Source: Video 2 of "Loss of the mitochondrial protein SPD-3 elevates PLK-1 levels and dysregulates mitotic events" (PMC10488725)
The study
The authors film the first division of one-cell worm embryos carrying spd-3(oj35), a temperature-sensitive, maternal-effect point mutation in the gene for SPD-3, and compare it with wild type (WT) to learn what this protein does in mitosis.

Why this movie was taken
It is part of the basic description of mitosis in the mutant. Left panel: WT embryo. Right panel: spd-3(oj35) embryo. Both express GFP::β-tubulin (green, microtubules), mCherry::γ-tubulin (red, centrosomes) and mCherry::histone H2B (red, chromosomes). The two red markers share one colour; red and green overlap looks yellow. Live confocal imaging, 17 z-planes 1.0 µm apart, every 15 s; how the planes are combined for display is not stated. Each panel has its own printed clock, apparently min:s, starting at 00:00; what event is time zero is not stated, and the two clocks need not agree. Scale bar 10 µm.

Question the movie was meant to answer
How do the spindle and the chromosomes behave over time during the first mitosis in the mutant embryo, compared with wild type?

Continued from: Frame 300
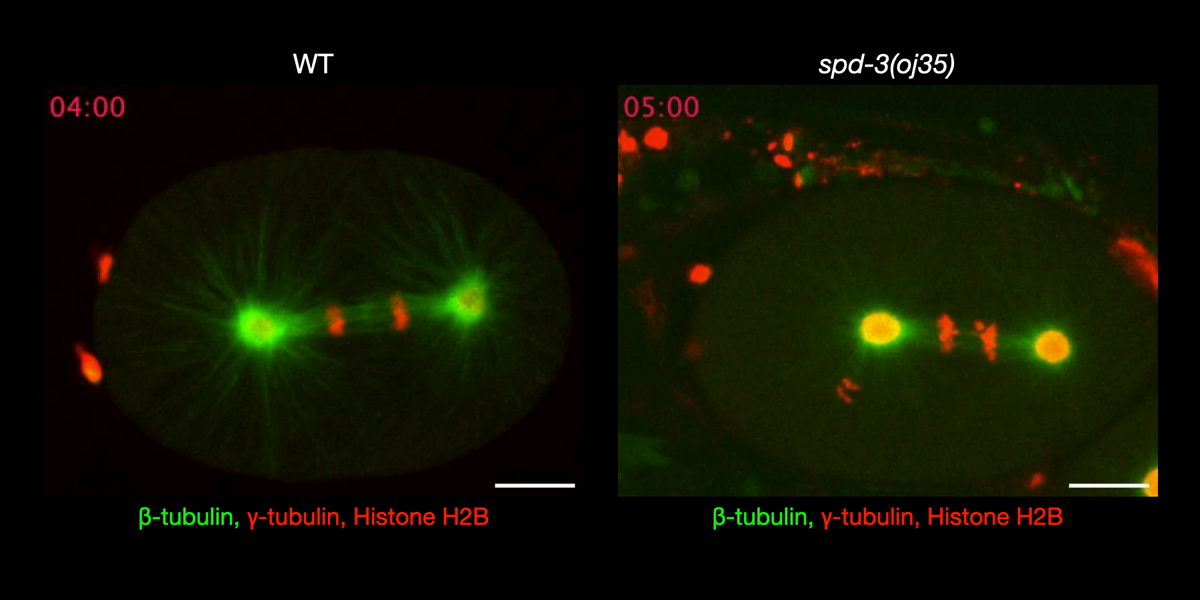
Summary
In the one-cell embryo, two centrosomes build a spindle around the parental chromosomes, align them, and pull the sisters apart along the long axis. In wild type, the spindle is near that axis from 00:00. Chromosomes congress by 00:45, form a plate by 01:30, and separate by 03:15. The poles spread from about 14 to 26 µm by 04:00, and the posterior pole rocks, consistent with cortical pulling.

In spd-3(oj35), the centrosome axis starts about 45° oblique, and two chromosome groups, each in its own nuclear haze and so probably the parental sets, flank it. The posterior haze fades first. Fibers reach both groups by 02:15. The groups converge by 03:00, forming a nearly continuous plate at 03:30 that straightens by 04:00 as the axis levels. Sisters separate at 04:30, mainly through pole separation, with chromatin lagging between them. One stray chromosome stays outside the spindle throughout, with a fiber pointing to it from one pole, and opens into two strands at anaphase.

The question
The mutant spindle begins misoriented and holds two separate chromosome groups. It later aligns, gathers most chromosomes and divides them, but late and imperfectly. The contrast is clearest at 00:45 (wild-type band, split mutant groups), 03:00 (compact plate, loose column), 04:00 (wild-type anaphase, mutant metaphase) and 05:00 (thin link and excluded chromosome). The mutant's poles are also closer together at anaphase onset, about 17.5 versus 20.5 µm. Nuclear haze fades at nearly the same clock time in both, so the 75 s anaphase delay is mostly real.

The movie clearly answers the question for these two embryos, but only partly for the mutation: there is one embryo per genotype, the mutant appears to be filmed inside its mother, and recording stops before division ends. Other spd-3(oj35) embryos in the study's movies also show two slowly uniting groups. None of this shows how SPD-3 acts.

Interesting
1. The mutant's γ-tubulin spots are larger, yet its asters look sparse and its posterior centrosomal tubulin dims more than the cytoplasm. Poor microtubule growth is not the obvious reason, since EBP-2 plus ends are at least as numerous in a sibling mutant movie. Display, depth or microtubule stability may matter. Low confidence. Test: matched-exposure quantification of tubulin and γ-tubulin outside the mother, and ATP depletion in wild type.

2. The stray chromosome opens into two strands as the plate splits. Cohesion may be lost cytoplasm-wide, without attachment to both poles. It carries about one chromosome's histone signal and could be one of the normal twelve, left outside a pronucleus and held by one pole. Two probable polar bodies at the anterior argue against outright extrusion failure. Moderate confidence in the splitting, low in its origin. Test: film meiosis, label parental chromosomes separately, and image cohesin.

3. Mutant anaphase starts within about a minute of its plate becoming nearly continuous, versus about 105 s in wild type. A checkpoint may have been waiting for attachments, or a slow cell-cycle timer may have expired. In a sibling movie, an mdf-2-depleted mutant's chromosomes loosen and it furrows with its two groups still not united in one plate, which favours the checkpoint. Low to moderate confidence. Test: time anaphase from envelope breakdown, with and without MDF-2, in many embryos.

